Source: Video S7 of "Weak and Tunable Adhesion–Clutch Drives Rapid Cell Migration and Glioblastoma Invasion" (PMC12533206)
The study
The authors use mouse bone marrow-derived dendritic cells, and separately human glioblastoma cells, to ask how forces made inside a cell reach its surroundings during migration. They focus on shootin1b, a splice variant of shootin1a, a protein known from neurons to link moving actin filaments to adhesion molecules.

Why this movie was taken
It compares actin at the leading edge of cells with and without shootin1b. Left column: wild-type dendritic cell; right column: shootin1b knockout dendritic cell. Top row: HaloTag-actin labelled with TMR ligand, seen as speckles that can be traced individually. Bottom row: Lifeact-EGFP in the same cells, marking F-actin and used to follow extension at the edge. Cells are under agarose on laminin-coated glass with the chemokine CCL19 (200 ng/mL in the matching figure; the video legend does not restate the dose). TIRF microscopy, one image every 2 s. No clock or scale bar is visible in the two frames checked. Yellow arrowheads appear in the opening frame; the legend does not explain them.

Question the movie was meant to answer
How do actin speckles and the cell edge move over time, and does this differ between wild-type and knockout cells?

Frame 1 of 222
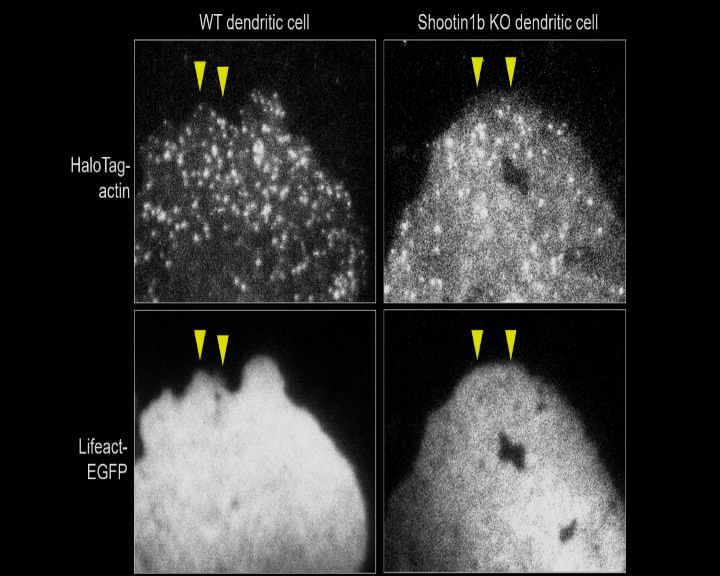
These dendritic cells crawl by assembling actin against the leading membrane. The membrane resists, so part of the growth pushes it outward and part slides the network rearward as retrograde flow. In neurons, shootin1a acts as a clutch, linking moving filaments to adhesion molecules that grip laminin; a tighter link slows the flow and turns more polymerization into protrusion. Here CCL19, which dendritic cells sense through CCR7, supplies the migratory stimulus, and the knockout tests whether shootin1b plays the clutch role. If it does, knockout speckles should slide back faster while the edge gains less ground.

At the start, both cells have a broad, F-actin-rich front spread against the laminin, since TIRF detects only the layer near the glass. Lifeact shows the wild-type front divided into several rounded lobes, suggesting locally uneven protrusion, whereas the knockout front is a single smooth dome. Actin speckles, probably small clusters of labelled subunits built into filaments, reach close to both edges. The knockout has fewer distinct speckles over more haze, perhaps unincorporated actin or just different labelling. Its gaps, dark in Lifeact and the larger one also in HaloTag-actin, are probably places where the ventral cortex lifts off the glass or lacks actin. One frame cannot reveal flow or extension, and one cell per genotype cannot establish a shape difference.

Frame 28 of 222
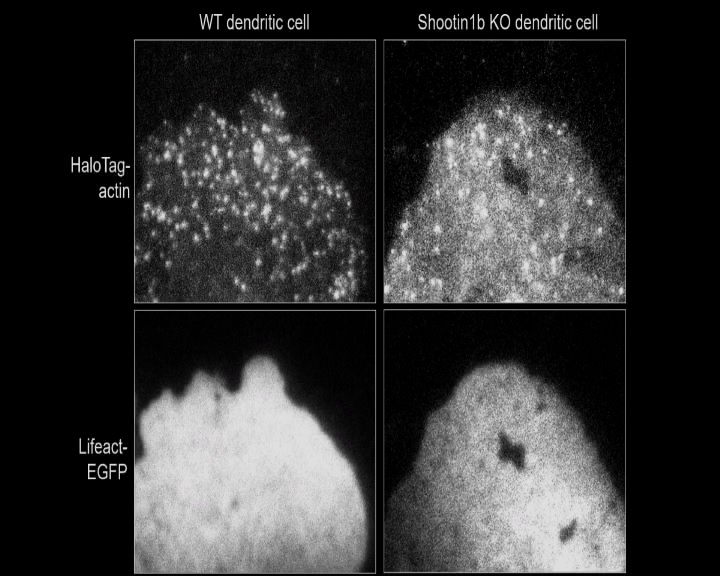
Neither cell has moved, and this stillness says nothing about their actin. Every HaloTag-actin speckle, every wild-type lobe and both gaps in the knockout's Lifeact layer keep the same place and shape, and even the grain of the image looks unchanged. Only the arrowheads have gone. In living cells, speckles normally shift, appear and vanish within tens of seconds as filaments flow and turn over, so the opening image is probably being held as a still while the arrowheads mark the edge regions to watch. The interval therefore should not be read as 54 s of stalled protrusion, or as a wild-type clutch gripping so firmly that flow stops, especially since the knockout is equally motionless. The clutch prediction remains untested, and these positions serve as the starting point for measuring speckle flow and edge extension.

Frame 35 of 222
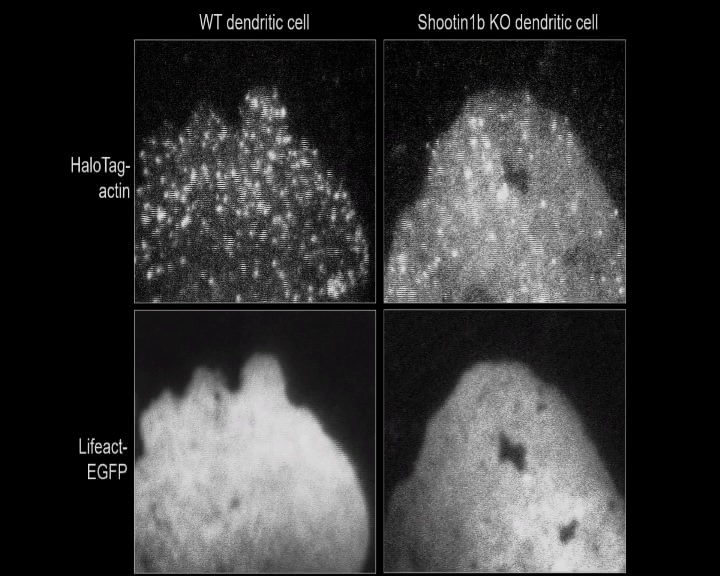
Actin in both cells is now visibly rearranging, which supports the reading that the opening image was a held still. HaloTag-actin speckles change together in both genotypes. In the wild-type cell they now fill the tallest lobe to its tip, and in the knockout a bright cluster appears beside the larger gap while several speckles near the apex fade. Filament assembly, disassembly and flow probably all contribute, but alternating lines suggest that neighbouring time points are blended, so I cannot follow single speckles or give a flow speed.

Lifeact shows the wild-type tall and middle lobes broadening and edging forward very slightly, as expected if polymerization is pushing the membrane. The knockout dome barely changes and its gaps stay in place. The wild-type cell's lower Lifeact signal starts with the blending, so it is not evidence of F-actin loss. These shifts are too small and brief to test the clutch.

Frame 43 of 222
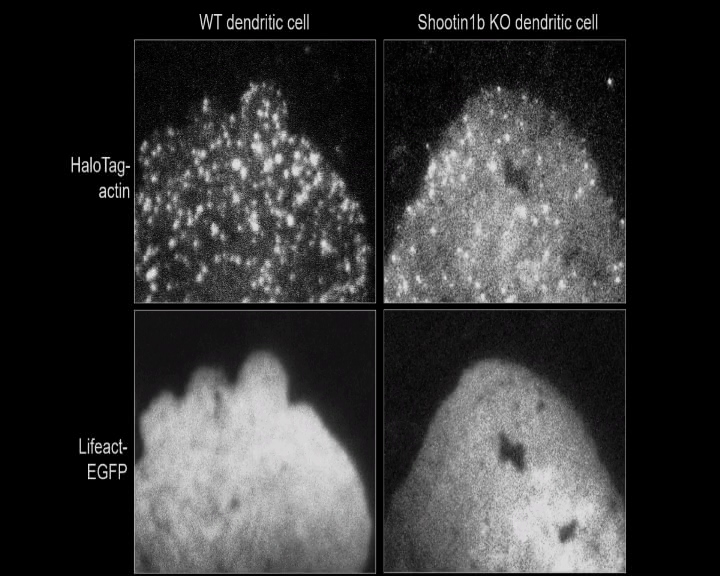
Both leading edges now advance unevenly, but the actin beneath them behaves differently: the knockout's network slides rearward while most wild-type actin stays nearly in place. In the knockout, HaloTag-actin speckles behind the apex can be matched between neighbouring exposures, each a little farther from the edge, as retrograde flow predicts. Wild-type speckles shift back less before they vanish, so turnover explains most of their rearrangement. This is the direction expected if shootin1b grips actin to laminin, although about five exposures in one cell per genotype are a thin sample.

Lifeact shows the wild-type tallest lobe widening and edging forward while the shoulder beside it swells, and speckles outline that lobe as labelled subunits probably join filaments near its membrane. The knockout also gains ground: its apex creeps forward and its flanks smooth into a more even dome. Losing shootin1b therefore does not abolish protrusion here.

Both knockout gaps keep their positions on the glass although the network around them flows, which argues against passive holes carried by actin and fits local lift-off or a fixed obstacle better.

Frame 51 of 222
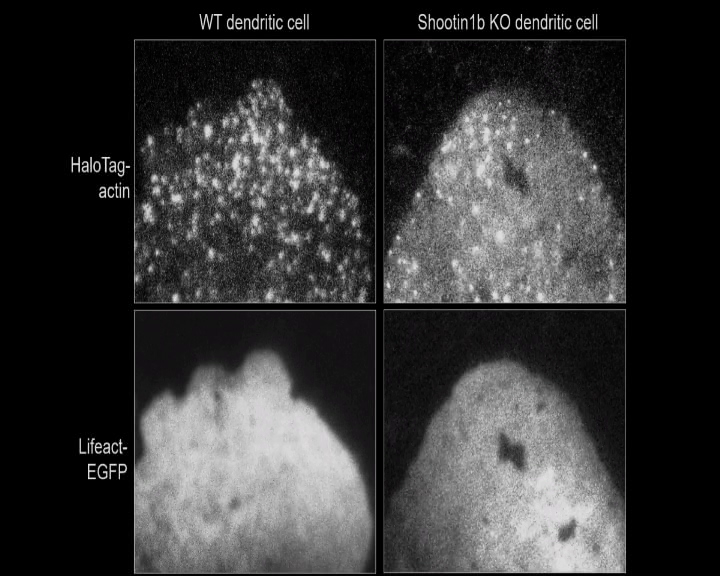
Both fronts renew their actin faster than they advance, but by different routes: knockout filaments keep sliding back from the edge, while wild-type filaments mostly turn over where they are. In the wild-type cell, HaloTag-actin speckles become denser from the base of the tallest lobe to its tip and sparser farther back. Individual speckles behind the front barely move, so changing assembly and turnover explain this shift better than flow. Lifeact shows that lobe widening slightly at its base while its tip gains almost nothing, and the cleft beside the middle lobe becoming shallower.

In the knockout, one side of the apex gives back a little ground while the other edges out, leaving a rounder cap with little forward gain. Speckles continue to move away from the membrane over successive exposures, several times faster than in the wild-type lobes. The hazy, speckle-poor rim they leave at the apex is therefore probably new network that has taken up little label, although speckle loss could contribute. Both gaps remain fixed. Fast slip beneath a stationary edge is what a weakened clutch predicts.

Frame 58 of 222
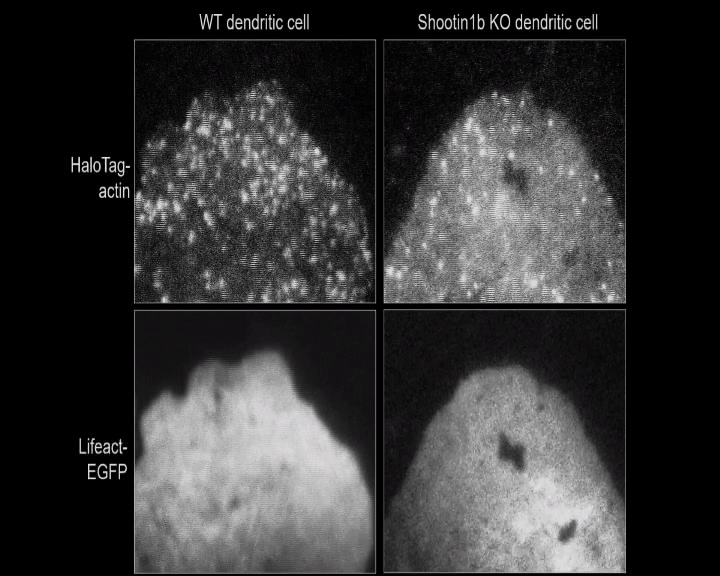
The two fronts now diverge: the wild-type cell fills in the spaces between its lobes while the knockout's apex gives back ground. In the wild-type cell, Lifeact shows the middle lobe rising, the cleft beside the tallest lobe shallowing and that lobe's outer notch smoothing, although its tip gains almost nothing. HaloTag-actin speckles first concentrate at the tallest lobe's base, then thin there as a denser zone appears farther back, while more populate the middle lobe. Individual speckles in and behind that lobe stay almost in place, so local disassembly and new assembly explain the shifting zone better than rearward flow.

The knockout's apex flattens and withdraws, leaving an indentation on one flank, while its speckles keep moving steadily away from the edge. Assembly there apparently no longer keeps pace with retrograde flow, perhaps helped by membrane tension, though wild-type edges also retract at times. Speckles again reach the apex, so the speckle-poor rim was transient; new incorporation or the edge moving back towards existing actin could explain their return. Both gaps stay fixed. Fast slip with edge loss fits a weakened clutch.

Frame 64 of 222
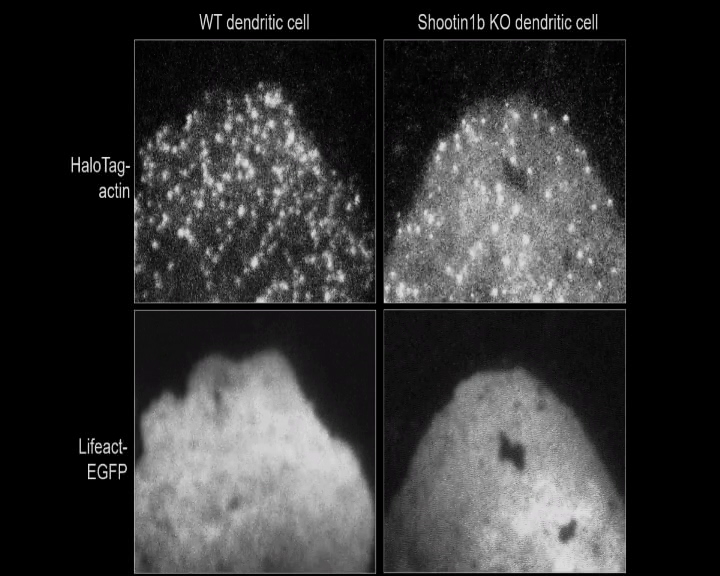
The wild-type cell keeps filling in its front, while the knockout's apex continues to lose a little ground. Lifeact shows the wild-type middle lobe rising nearly level with the tallest, whose tip barely advances, and a flank farther back bulging outward. Speckles there slip back only slowly, so assembly in the lagging stretches is turned largely into protrusion.

Wild-type HaloTag-actin speckles now form several slanting rows behind the front, and a cluster brightens at the tallest lobe's tip. The rows are probably actin bundles carrying labelled subunits along their length, though chance alignment is possible; they are not tracks of speckle motion. The cluster suggests local incorporation near the membrane.

In the knockout, the apex withdraws slightly further while the recent flank indentation fills and the opposite shoulder becomes slightly notched, so protrusion shifts sideways without shootin1b. Speckles behind the apex still move rearward from one exposure to the next, so new actin is being made there but slides back instead of holding the edge. The speckle-poor rim returns, so this feature comes and goes. Both Lifeact gaps hold still. Few distinct exposures fall in this interval, so the rate is rough.

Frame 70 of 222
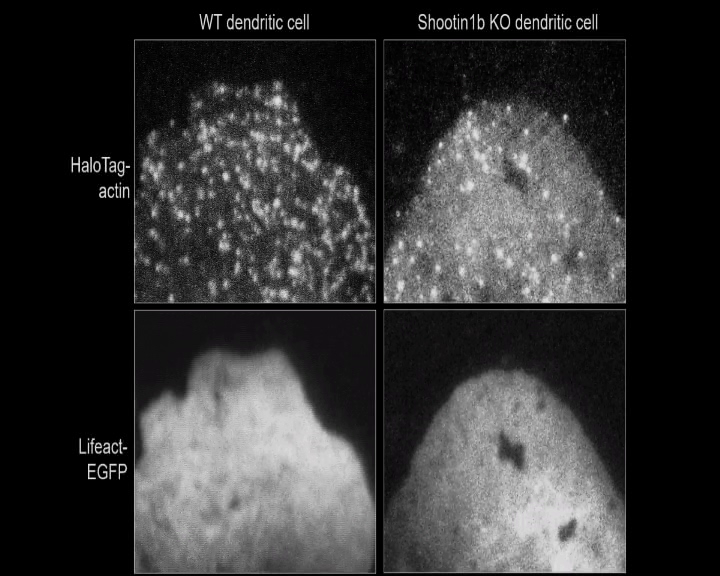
The wild-type cell is turning its lobed front into one broad front, because the lagging middle lobe gains ground while the tallest lobe has stalled. Lifeact shows the cleft between them almost filled, the middle lobe drawing level and the flank shoulder swelling outward. HaloTag-actin speckles now line this flattened edge, with a sparser strip behind them and then a denser band. The tip cluster has broken up and the slanting rows are gone, which weakens my bundle reading: chance alignment or short-lived arrays fit better.

The knockout apex smooths into an even cap while slipping back slightly on one side, perhaps as membrane tension rounds off its small notches. Speckles behind it continue rearward, gathering between one flank and the larger gap and thinning in the centre. The wild-type lobes also show some rearward slip here, so the contrast is smaller than before. Both gaps stay put, and the smaller is now faintly dark in HaloTag-actin too, favouring lift-off or an obstacle. One spot at the knockout's edge never moves; it may be label stuck to the glass, so it should not count as slow flow.

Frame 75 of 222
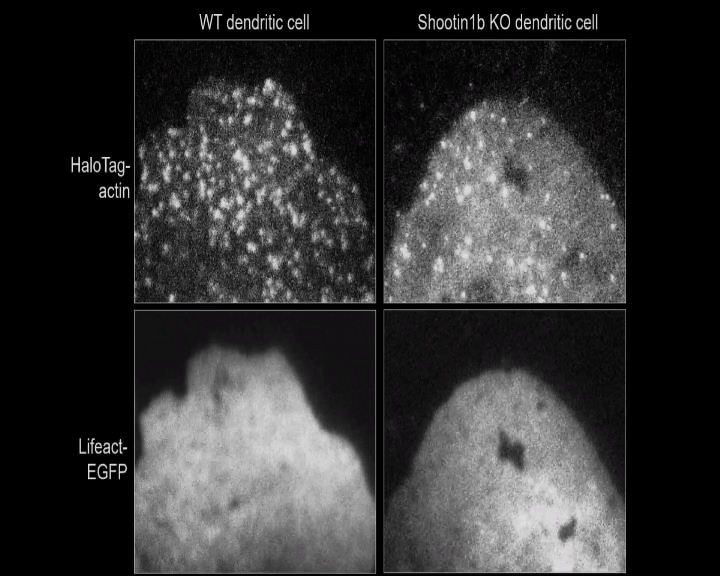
The wild-type cell keeps pushing its front out slowly while renewing the actin behind it. In Lifeact, the middle lobe edges forward and is now level with the tallest lobe or slightly ahead. A shallow dip remains between them, and the flank bulge barely changes. HaloTag-actin speckles gather at the tallest lobe's tip again, while the middle lobe's leading rim becomes hazy and speckle-poor. A short front-to-rear row behind that lobe survives successive exposures, so a short-lived bundle is possible again. Speckles crowd the centre and thin along the flank and rear, through flow or turnover.

The knockout's apex holds its position, with assembly probably balanced by backward slip or membrane tension. The speckles between its flank and the larger gap disperse, while both gaps stay fixed. The stationary edge spot I noted earlier has vanished without moving; bleaching or detachment would fit stuck label, but filament disassembly is also possible. Few distinct exposures separate these views, so flow speeds remain unresolved.

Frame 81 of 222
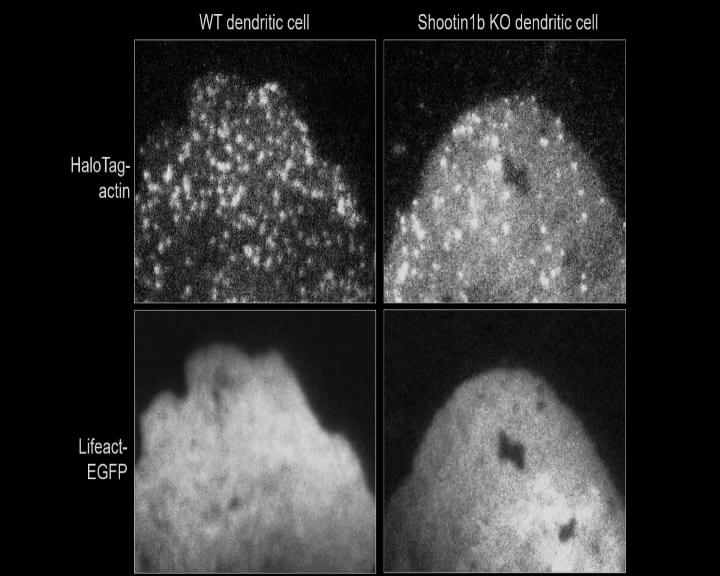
The wild-type cell is shifting its most advanced protrusion sideways, probably because assembly now exceeds backward slip more in the middle lobe than in the lobe that led before. Lifeact shows the middle lobe rounding and edging ahead while its neighbour's tip makes no clear gain, leaving a dip between them. HaloTag-actin speckles repopulate the middle lobe's once hazy rim, fitting new incorporation there, and gather along the flank shoulder. A bright cluster at the notch between the formerly tallest lobe and the shoulder can be found in successive exposures slightly farther back each time, which fits slow retrograde flow, although replacement by neighbouring speckles remains possible.

The knockout's apex smooths with almost no advance. Its speckles gather beside the larger gap and towards one flank of the apex, so actin still renews near the membrane without shootin1b. They tend to move back faster than those in the wild-type lobes, again suggesting that new network slips rather than pushes. Both large gaps stay fixed. About three distinct exposures separate these views, so this interval alone gives only a rough comparison.

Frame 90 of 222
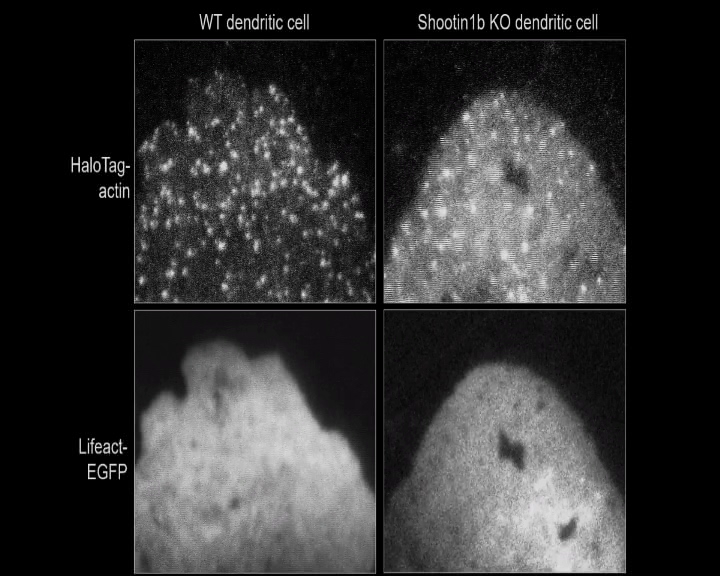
The knockout resumes protrusion after its pause although its actin is still sliding back, so assembly at its apex can outpace even fast slip. Lifeact shows the apex pushing outward and towards one flank, farther than the wild-type front advances here. Its earlier withdrawal therefore looks like one phase of a fluctuating edge. HaloTag-actin speckles behind the apex can be followed rearward over successive exposures at roughly three times the speed of those in the wild-type lobes, if both cells are shown at the same magnification. The clusters beside the larger gap disperse into a more even scatter as this happens, and both gaps stay fixed.

In the wild-type cell, the middle lobe widens and edges forward while its speckles largely disappear, leaving a hazy front. They probably disassembled as new growth took up little label, because slip in this lobe is slow. Behind the neighbouring lobe, a sparse patch appears farther back over successive exposures before filling in. This shift is much faster than the speckles themselves move, so it reflects changing assembly and turnover rather than network flow. Slow slip with advance in one cell and fast slip in the other fit the clutch prediction.

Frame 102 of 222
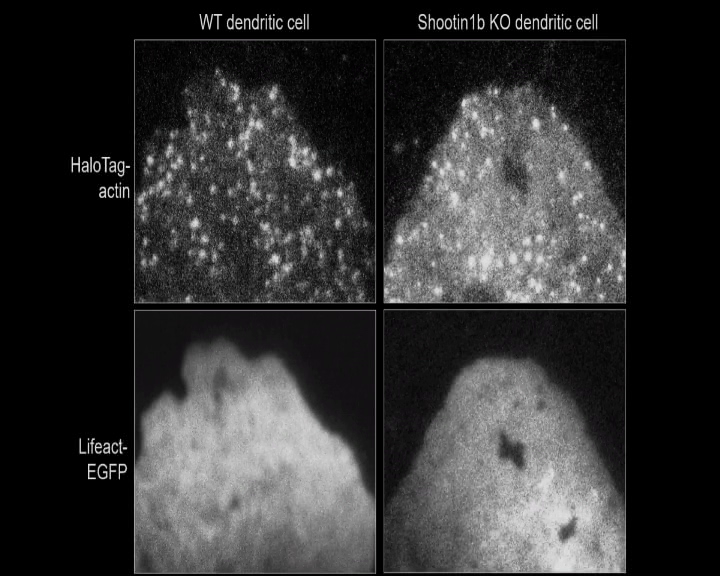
The knockout keeps protruding, now across a broader front, while its network continues to stream rearward, so its assembly must be fast enough to supply both. Lifeact shows the apex widening from a dome into a flat-topped cap and edging forward, more than the wild-type tips gain here. This reinforces the idea that its earlier withdrawal was a fluctuation. HaloTag-actin speckles come to line one shoulder of the cap, fitting incorporation near the membrane, and speckles behind the apex move back steadily, about three times faster than in the wild-type lobes. Both gaps stay fixed as the network passes them.

The wild-type cell gains mainly sideways: the notch between the formerly tallest lobe and the flank shoulder fills, while the middle lobe barely advances and its rim becomes slightly scalloped, probably from uneven local assembly. Speckles return to that lobe's hazy front, consistent with renewed incorporation, and slip back slowly. A cluster behind the neighbouring lobe brightens and then disperses without a clear rearward path, and later flank clusters cannot be matched to it, which favours turnover over flow. In this pair, brief protrusion is therefore possible despite fast slip.

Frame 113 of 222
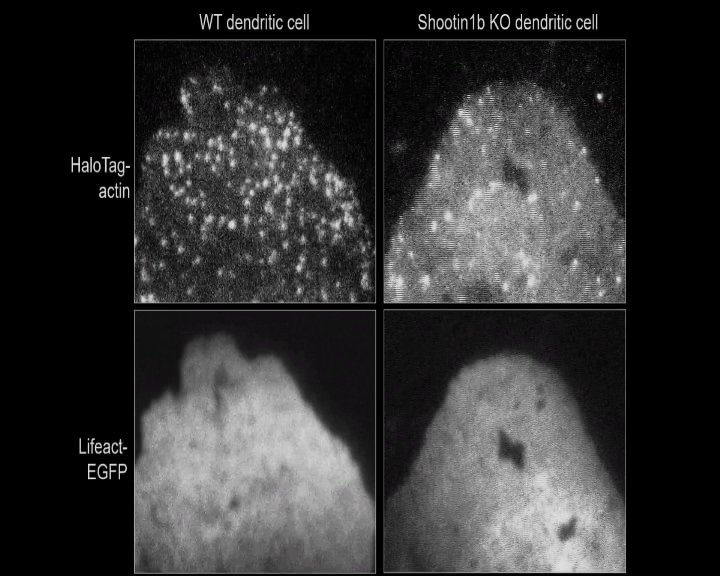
The knockout pushes one shoulder outward while its actin keeps sliding away from the edge. Lifeact shows the flat cap rounding into a dome: the centre moves out slightly and one shoulder much more, so protrusion continues without shootin1b. HaloTag-actin speckles become sparser, especially along the hazy apex, but those that remain can be followed rearward over successive exposures, roughly three times faster than in the wild-type lobes. The large gaps and small Lifeact pits near the apex hold still as this network passes, arguing further against passive holes in flowing actin.

The wild-type cell changes where its actin is labelled more than it moves it. Speckles first line the rim of the formerly tallest lobe, then crowd just behind it, and finally form a dense zone farther back as the tip thins. The zone travels about ten times faster than the speckles within this lobe, so it probably marks a shifting region of incorporation and disassembly rather than network slip. Lifeact shows almost no advance of that tip. The middle lobe edges ahead with a speckle-poor interior, where slip is slow and assembly can push the membrane, and the flank notch fills further.

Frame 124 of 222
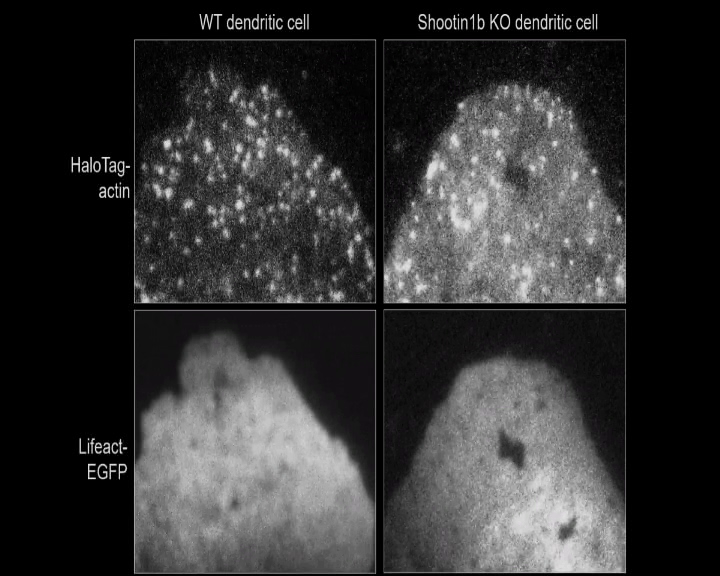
The contrast in actin flow persists: knockout speckles stream back from the edge while wild-type speckles creep. In the wild-type cell, the dense HaloTag-actin zone behind the formerly tallest lobe lies progressively farther back over several exposures and loosens as it goes, but the speckles inside it hardly move. A travelling region of incorporation and disassembly therefore explains it better than retrograde flow. Fresh speckles then appear at that lobe's tip, as expected where filaments assemble at the membrane. Lifeact shows the middle lobe rounding and gaining slightly, while a small bulge forms on the flank, so protrusion remains local.

The knockout's dome flattens: its centre gives back a little ground as one shoulder and the flank beside it push outward. Speckles now line this apex and a ring-like cluster appears behind one flank, showing that its hazy, speckle-poor front was temporary. From the apex, speckles can be followed rearward at several times the wild-type speed, so new incorporation at the membrane is being carried inward instead of advancing the centre. Both large gaps remain fixed. This is the pairing of fast slip and lost ground that weak actin-laminin coupling would produce, though the advancing shoulder shows it is not absolute.

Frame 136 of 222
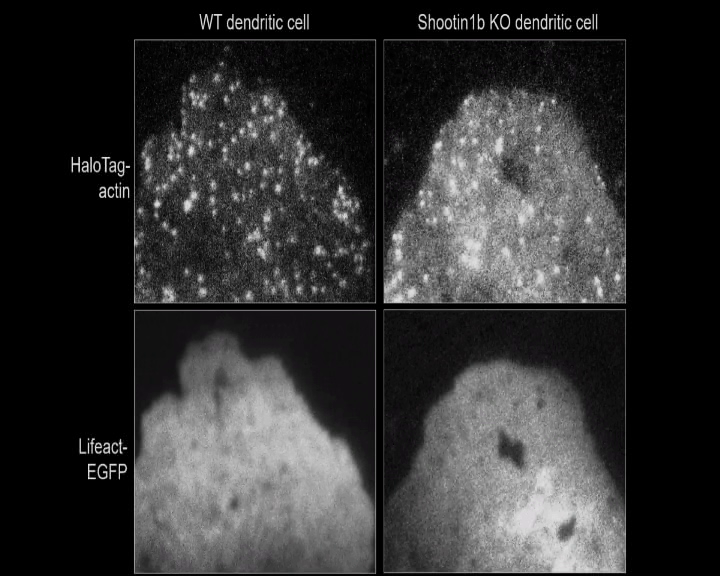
The two fronts are now redistributing actin more than they are gaining ground, but the knockout loses more of its assembly to backward slip. In the wild-type cell, Lifeact shows the middle lobe holding position and the formerly tallest lobe only slightly fuller. HaloTag-actin speckles brighten at the middle lobe's tip, leave it hazy, then repopulate it, fitting repeated incorporation at the membrane, and they move back only slowly. A cluster appears at the flank shoulder and stays there over successive exposures, consistent with anchored actin or repeated local assembly.

The knockout's apex withdraws slightly, most at one shoulder, while the opposite flank bulges outward, leaving a small notch. Protrusion has again moved sideways. Speckles behind the apex continue rearward at more than three times the wild-type pace, so those thinning at the receding shoulder have probably been carried inward as well as lost by disassembly. Others gather between the bulging flank and the larger gap. The ring-like cluster compacts and disperses; the later cluster farther back cannot be traced to it, so it is not evidence of flow. Both gaps stay fixed.

